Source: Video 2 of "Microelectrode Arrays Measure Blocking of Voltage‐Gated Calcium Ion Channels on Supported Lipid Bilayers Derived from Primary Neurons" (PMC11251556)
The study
The authors collect plasma-membrane material from neuron-like SH-SY5Y human neuroblastoma cells and from rat cortical neurons, spread it as supported lipid bilayers on conducting-polymer microelectrodes, and use electrical impedance to test drugs acting on calcium channels.

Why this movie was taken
To follow cultured cells during the chemical treatment used to harvest membrane. The cells are SH-SY5Y; the related figure says they were differentiated (retinoic acid, then BDNF, 10 days), but the frames do not say so. They sit in vesiculation buffer (calcium, HEPES and salt, with 25 mM formaldehyde and 2 mM dithiothreitol) at 37 °C and 5% CO2. Single-panel, label-free brightfield from an Incucyte live-cell imager; no fluorescent marker. Field 0.88 x 0.65 mm; scale bar 200 µm. The printed clock runs from 0 h to 6 h over 13 frames, so about 30 min apart; the caption says 5 hours. The match rests on the scale bar and cell appearance.

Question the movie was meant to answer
What happens to the cells and their surfaces during this treatment, when, and on which parts of the cells?

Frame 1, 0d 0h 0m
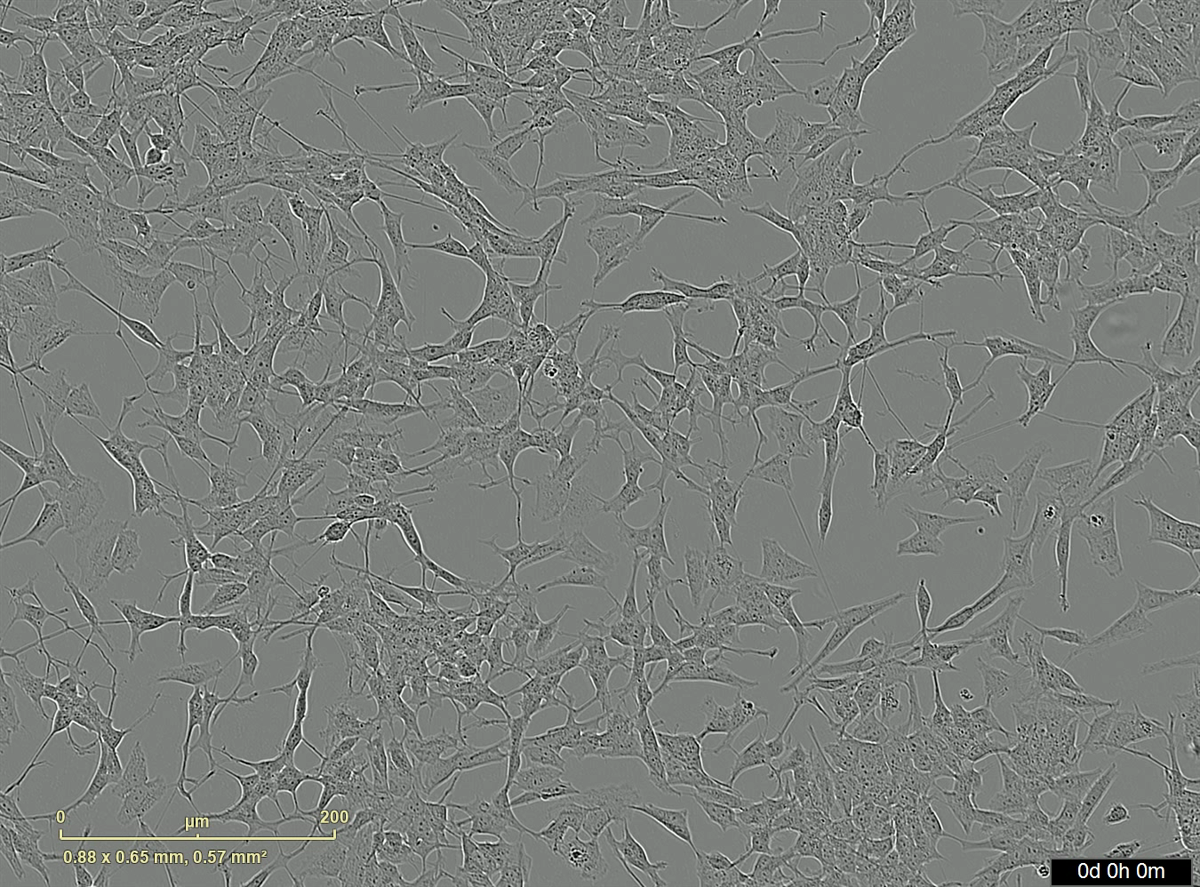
These SH-SY5Y cells form a living, adherent network: flattened or spindle-shaped bodies grip the dish and touch neighbours in clusters, while thin processes bridge the cell-free gaps, some spanning several cell lengths. That shape fits a neuron-like state, although brightfield cannot show whether the processes carry neuronal markers. Normally, linker proteins and the lipid PIP2 pin the plasma membrane to a contractile actin cortex, microtubules support the neurites, and adhesions hold the cell flat against cortical tension.

The buffer attacks this arrangement. In other cell types, formaldehyde with dithiothreitol, helped by calcium, loosens membrane from cortex; internal pressure then inflates the bare patches into blebs, which can pinch off as giant plasma membrane vesicles carrying membrane proteins but little cytoskeleton. Formaldehyde also crosslinks proteins, so the cells are being partly fixed while they shed membrane, and this blebbing need not be apoptosis.

At clock zero the treatment has left no obvious mark. Cell edges are smooth and concave between anchor points, neurites are taut and continuous, and I see no clear balloon-like blebs. The few compact, granular, refractile bodies are probably dying cells or debris already present, a background against which later vesicles must be judged.

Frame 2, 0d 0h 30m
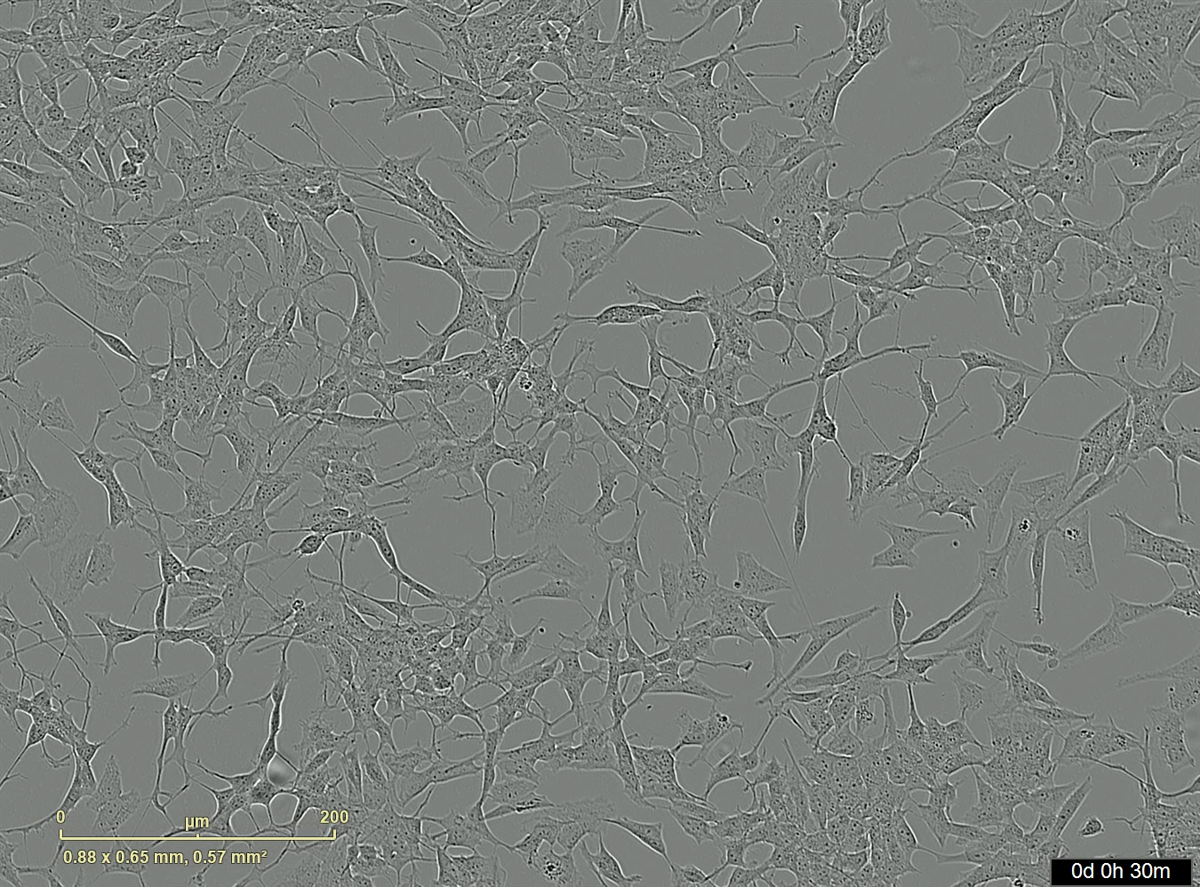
The first blebs have opened on a few cells within half an hour, so the buffer frees membrane locally before most of the culture responds. One spindle-shaped cell carries a single dark bud about 5 µm wide, and a neighbour has several rounded ones, up to about 9 µm. Elsewhere, a dense knot where thin taut processes meet has swollen into a sphere of about 6 µm, and a process leaving it has broken into beads. Membrane tubes can bead when their tension rises or their internal support fails, so this process has probably lost some of its cytoskeletal support.

Most cells have not yet blebbed. The same bodies, concave edges and bridging processes match one for one, so adhesions and cortex still hold them in place. Untreated cells of this kind usually ruffle and move their process tips within half an hour, so formaldehyde has probably begun to arrest motility, although two frames cannot exclude movements that reversed between them. Why a few cells yield first is not shown; local differences in cortex, tension or exposure could explain it.

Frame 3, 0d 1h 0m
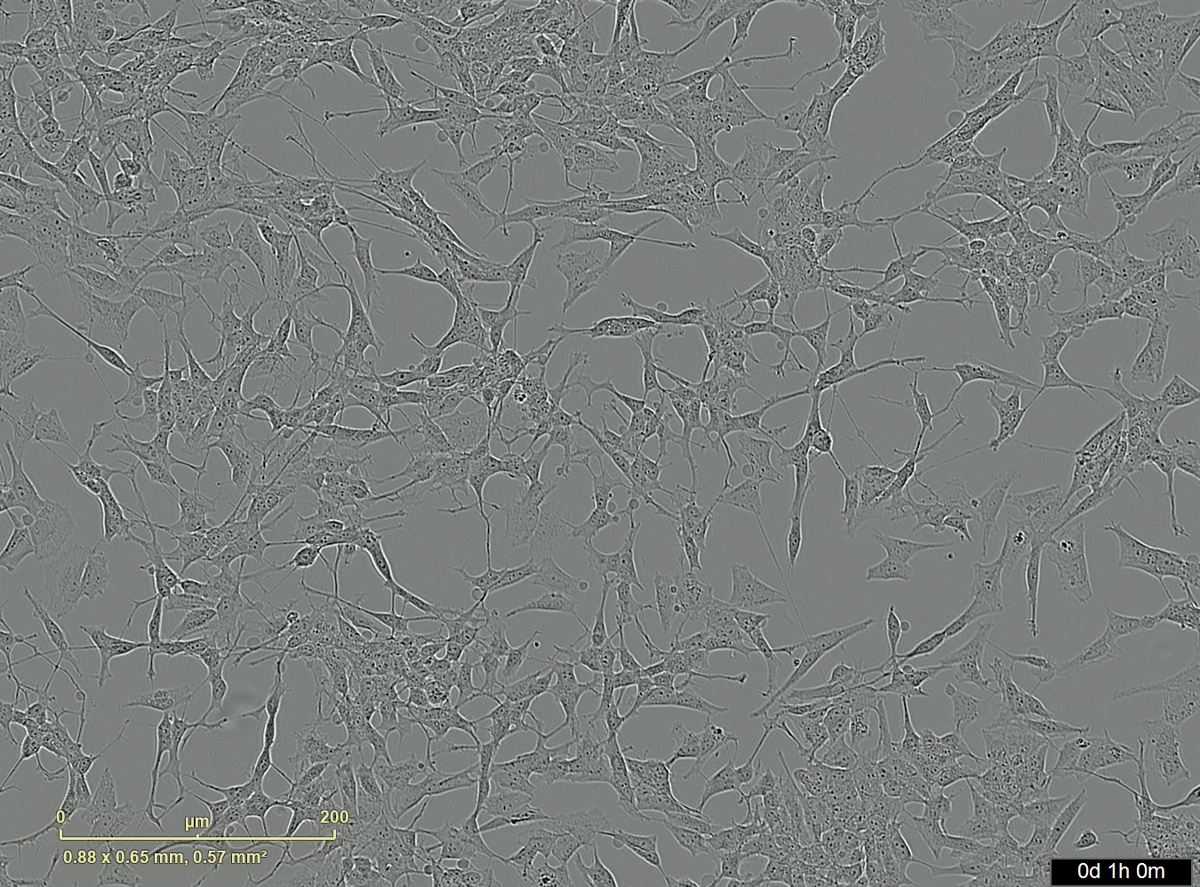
Blebbing spreads from a few cells to many: between 30 and 60 minutes, round membrane balloons, mostly about 5–12 µm across, appear along cell bodies and processes in all parts of the field. The few that were already open have grown wider. Most abut the margins of cell bodies or lie against processes, and some round outlines over crowded clusters may be blebs on upper surfaces. The smallest buds look darker than the medium, as expected if they first fill with cytosol near its full density; the largest already look paler. Very small spheres can also look dark for optical reasons, so the shade alone does not measure their contents.

The parent cells keep their concave edges and neurites, so release is local: adhesions and the internal scaffold, probably stiffened by crosslinking, hold while patches of membrane yield to internal pressure. Whole-cell rounding, as in typical apoptosis, is absent. The staggered start suggests that attachments must weaken past a threshold before pressure can inflate a patch, and that cells reach it at different times. Brightfield cannot show whether any bleb has pinched off.

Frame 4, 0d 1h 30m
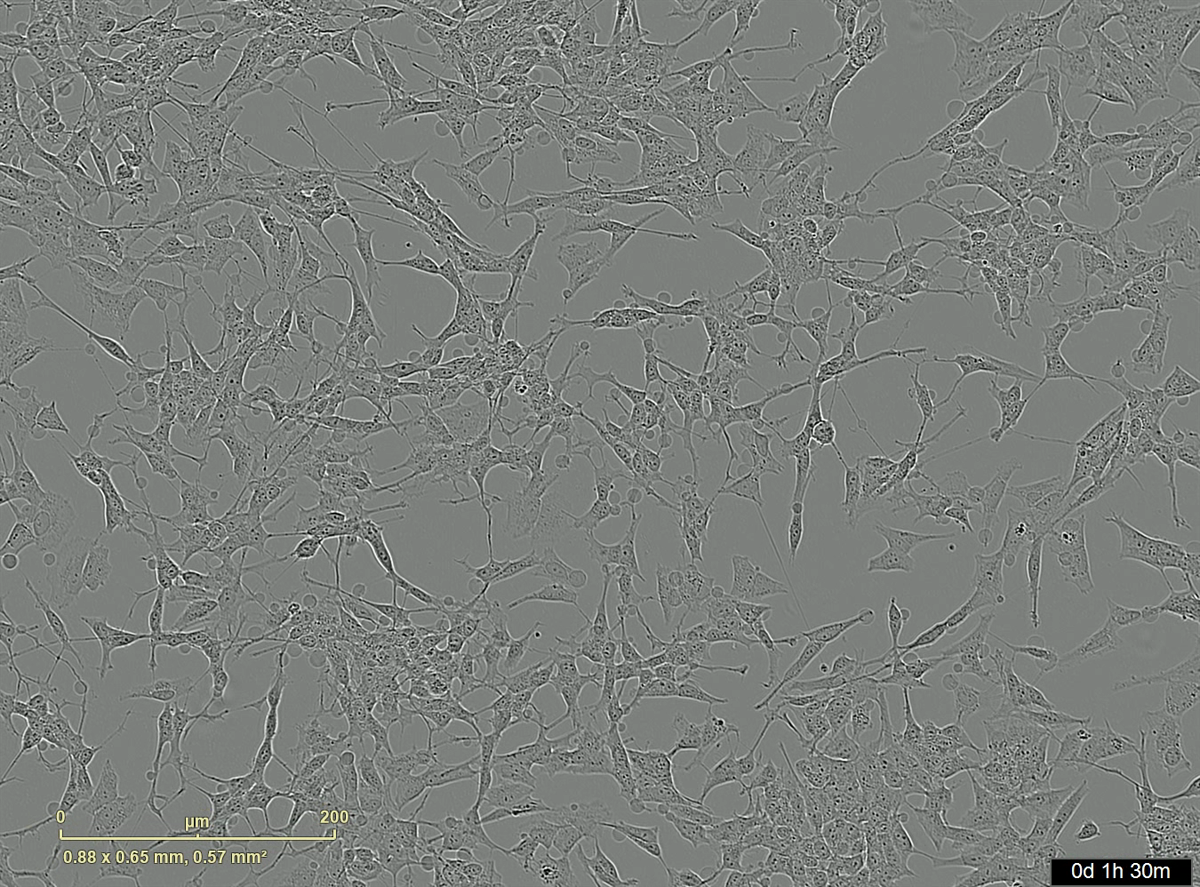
The cells are now inflating the blebs they have and starting new ones, so membrane release is speeding up and spreading. Several balloons still sit at the same cell margins and have grown, some from about 7 to 10 µm across. That growth roughly doubles their surface, and because a lipid bilayer stretches only a few percent before tearing, membrane must be flowing in from the cell surface, its folds or internal stores. The balloons also turn from dark to pale as they widen, which suggests that water enters and dilutes the cytosol inside. Live-cell blebs usually regrow actin and retract within minutes; the persistence and growth here suggest that no working cortex is pulling these back.

New blebs also appear at the tips of thin processes and at the pointed end of a flat cell, so neurite membrane yields as well as that of cell bodies. Nuclear outlines and nucleoli stand out more in some cells while close neighbours look unchanged. A focus shift would affect neighbours together, so the cytoplasm itself is probably changing cell by cell, through dilution, fixation or a change in cell height.

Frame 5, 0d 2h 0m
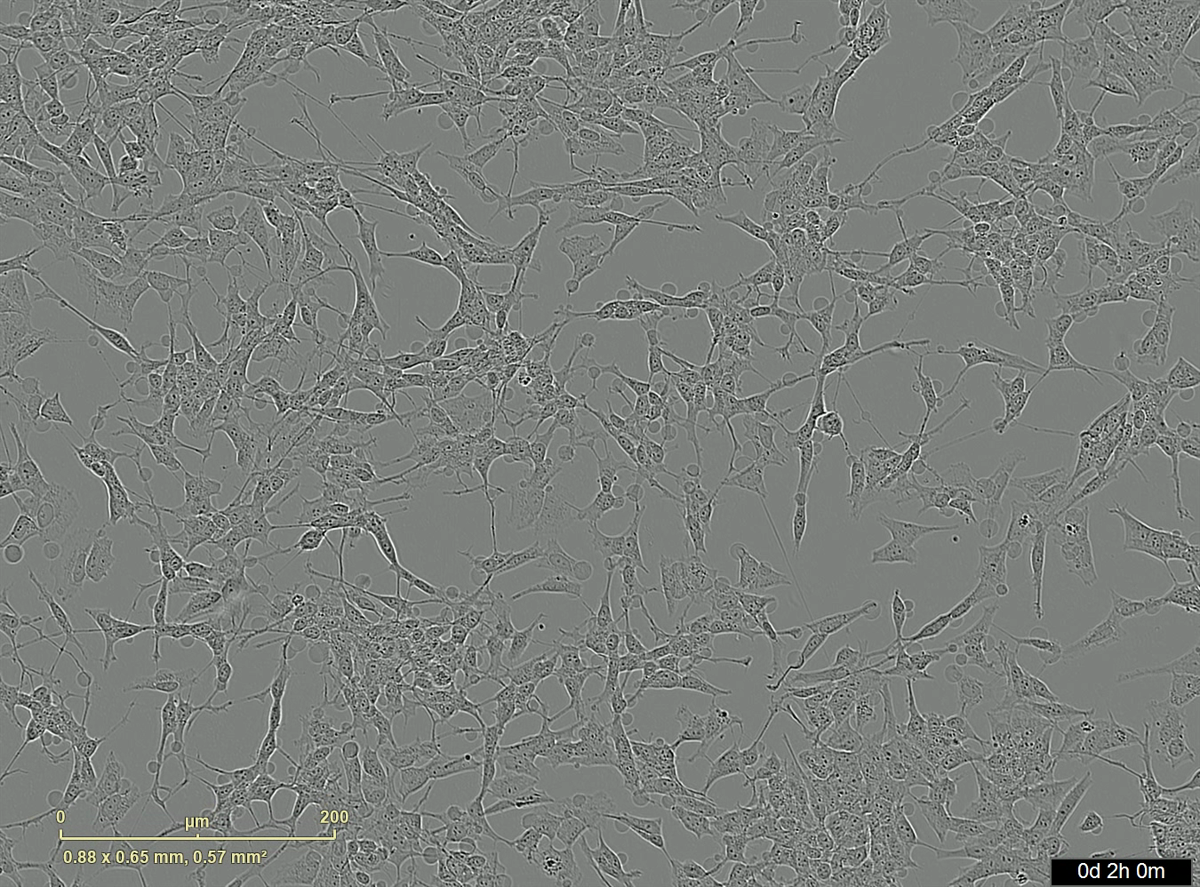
The cells are both opening new blebs and enlarging old ones, so membrane release is still recruiting fresh sites. Among blebs traced one by one, at least as many opened in this half hour as in the one before, and most existing ones widened, typically by 1–2 µm. Some sites yield suddenly: a flat cell's corner that was bare at 1 h 30 min now sits inside a balloon about 12 µm wide.

Some parent cells change with them. One tapered cell has a balloon about 13 µm across beside a rear end that has collapsed into a thin, dark tail, and the thin sheet joining two other cells has narrowed to a strand with a gap in it. Cytoplasm and membrane have therefore probably moved out of these regions, although local retraction would look similar. A 12 µm sphere holds nearly 1 picolitre, a large share of a small cell's volume, so water probably enters from the buffer as well. Most bodies and bridging neurites still keep their overall layout, as expected of a crosslinked scaffold, but it does not hold every thin region. Brightfield cannot tell a bleb on a neck from one detached and stuck nearby.

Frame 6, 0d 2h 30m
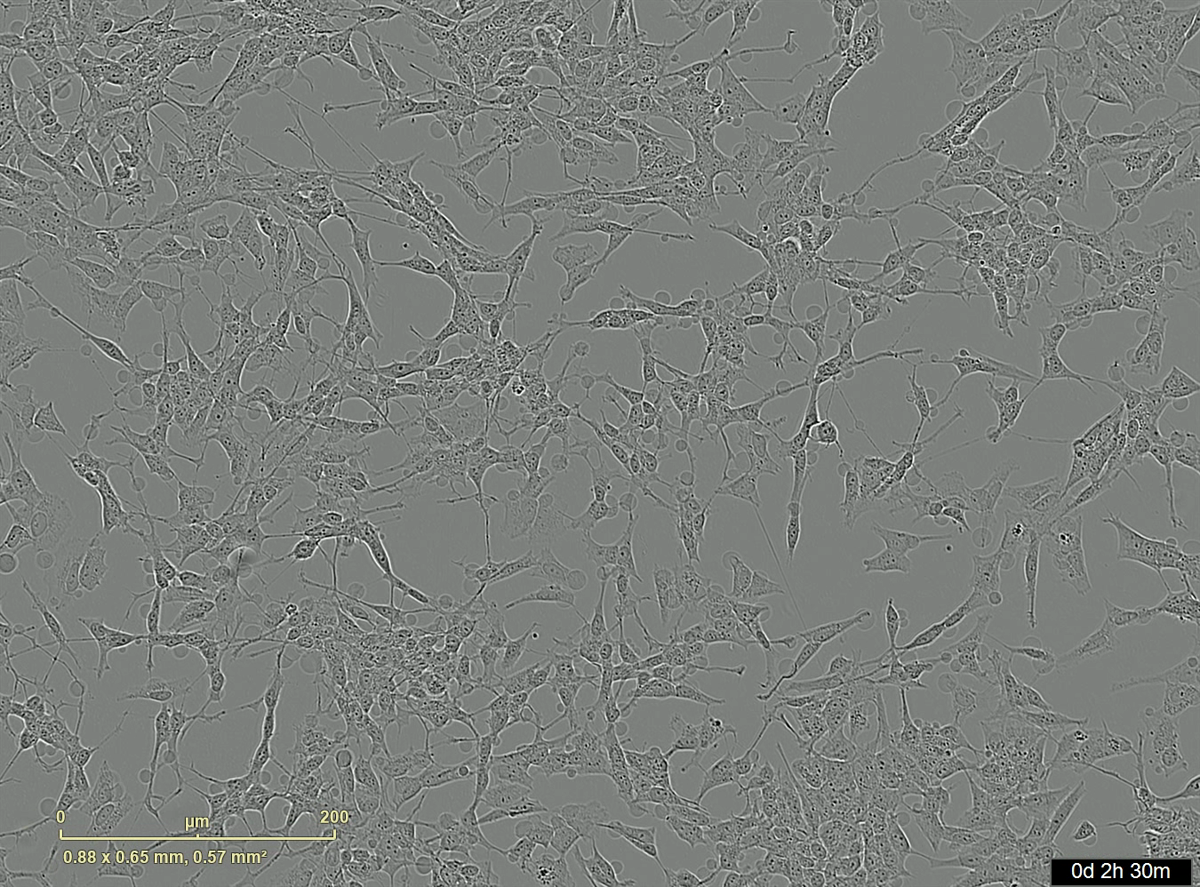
The cells are still inflating their membrane balloons and adding new ones, but both processes are slower than in the previous half hour. Most traced balloons widened by somewhat under 1 µm, which is still about a quarter more volume; one at a cell edge goes from roughly 13 to 15 µm, about half as much volume again. Fluid must still be entering as the membrane supply keeps pace. The newest buds are small and dark beside the older, paler balloons, so cells that had resisted are still beginning to yield.

Many balloons hold their place relative to the cell for the whole half hour. A freely floating 10 µm sphere would probably wander 10 µm or more in that time, even without currents, so these are most likely still held by a neck or stuck to the cell or dish. Vesicles that float away could be missed.

The network keeps its layout, with no general rounding or lysis, but bright clefts now separate some neighbouring cells that had looked continuous. Those cells have probably drawn slightly apart or lost thickness at their shared border, which suggests that contacts yield in places while the attached scaffold holds.

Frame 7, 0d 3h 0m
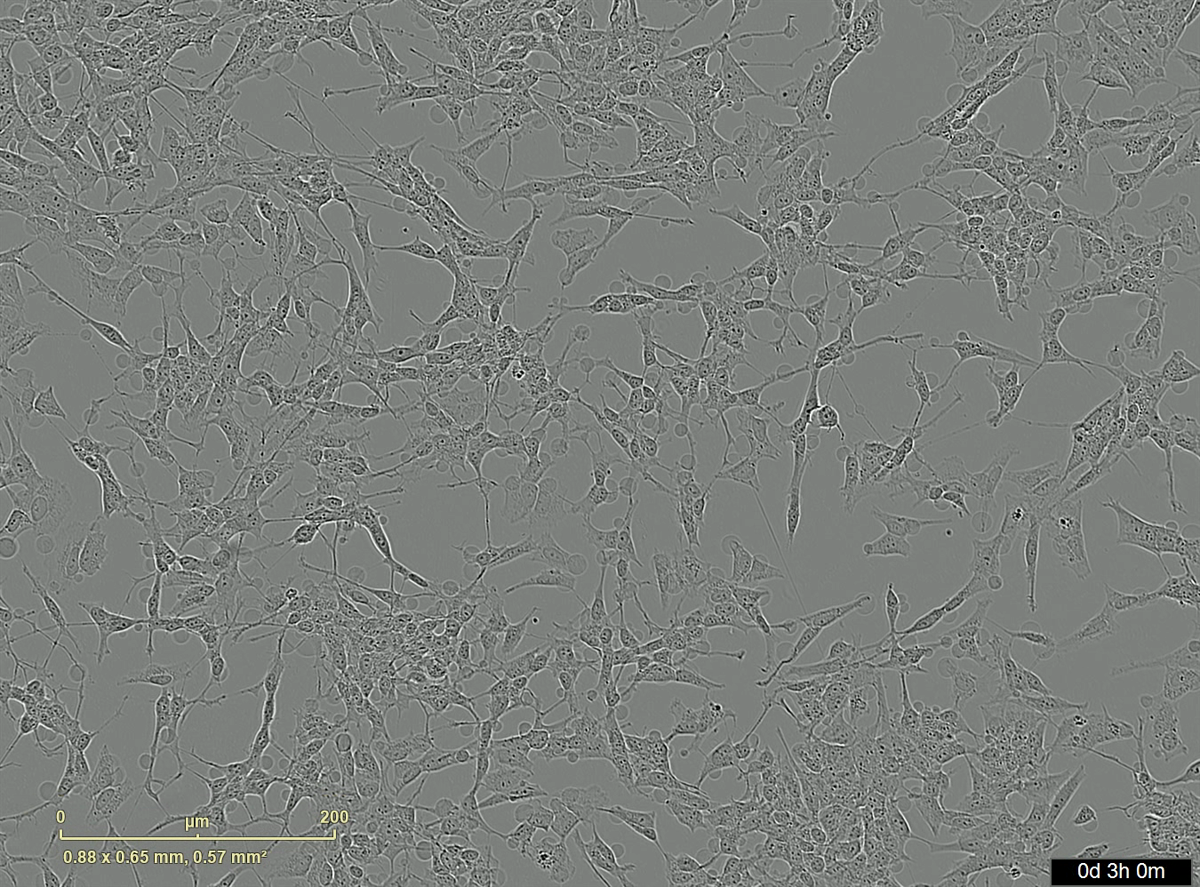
Blebbing is slowing but has not stopped: most balloons widened by roughly another 1 µm or less over this half hour, and only a few new buds opened, far fewer than between 1 h 30 min and 2 h. One dark bud has newly appeared on a thin process over a cell-free gap. Balloons at the ends of spindle-shaped cells, beside neurites and along cluster margins stay next to the same parents, many at about 10–14 µm.

Several limits could explain the slowdown. Spare membrane in folds and internal stores may be running out, the pressure difference may be falling as fluid equalises, or crosslinking may now restrict further flow of membrane. The sites ready to yield may also have mostly done so. Brightfield cannot choose among them.

Fine tips and bridging neurites mostly remain in place, as expected of a fixed scaffold, while the clefts between some clustered cells stay open. The blurred object above a cluster has moved along but is still present; its drift shows something loose above the layer, which could be debris and cannot be counted as a released vesicle.

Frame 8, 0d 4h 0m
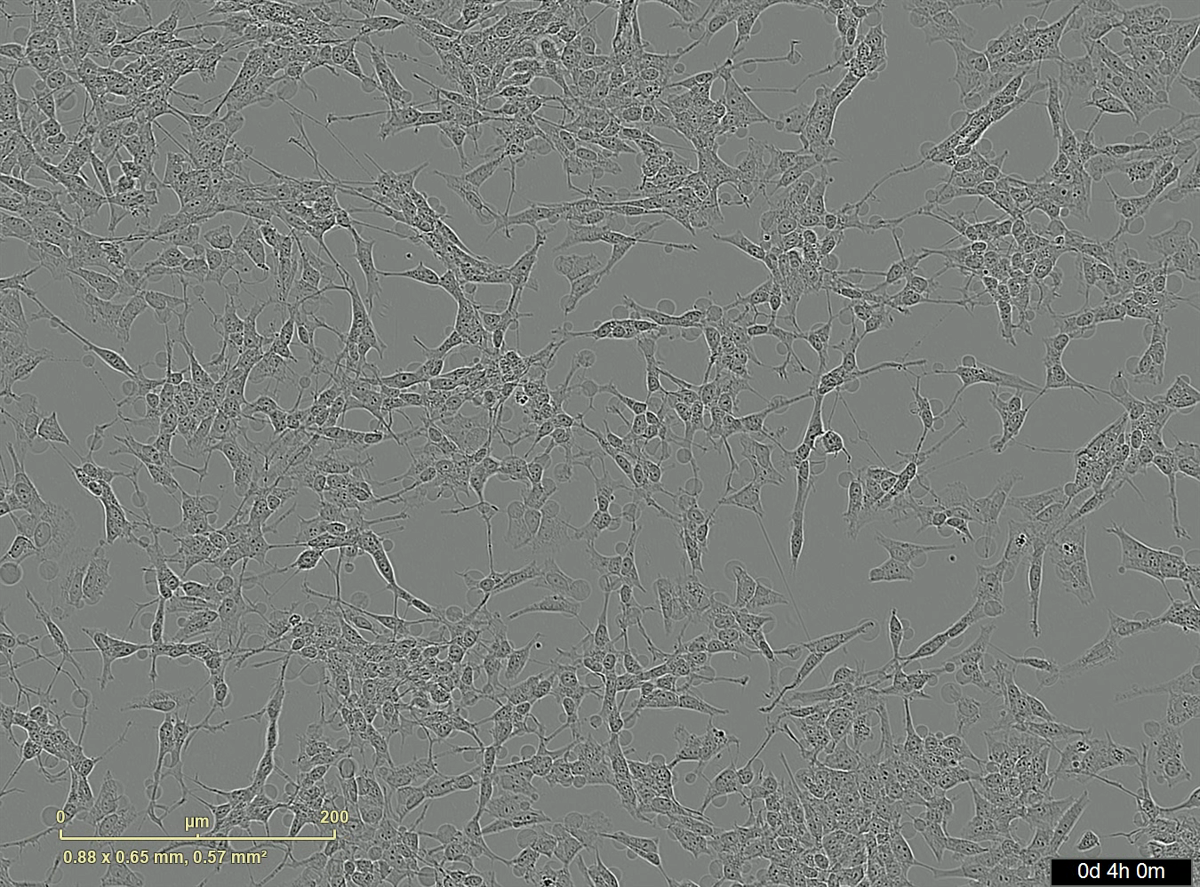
The cells are approaching a steady blebbed state. Over this full hour most balloons still widened, but typically by only about 0.7 µm, roughly half the earlier hourly pace. The youngest grew most: balloons near 9 µm reached about 11 µm, while older, larger ones changed little. Membrane supply and the pressure driving it are therefore probably coming close to balance, or crosslinking now restricts flow.

A few blebs went the other way. A dark balloon on the process of a spindle-shaped cell has faded into the outline of that process, and a small sphere at the end of another process shrank from about 8 to 7 µm and darkened. Flattening, loss of fluid or return of membrane to the cell could each explain this, so retraction cannot be excluded everywhere. Most balloons stay with their parents, which fits tethering or sticking; freeing them for harvest may need agitation.

Some balloons, including one at the end of a thin process, have speckled interiors, so they probably hold organelles or particles, or have wrinkled or crosslinked surfaces. Most neurites keep their place, but one clustered cell has drawn in an edge and widened the cleft beside its neighbour.

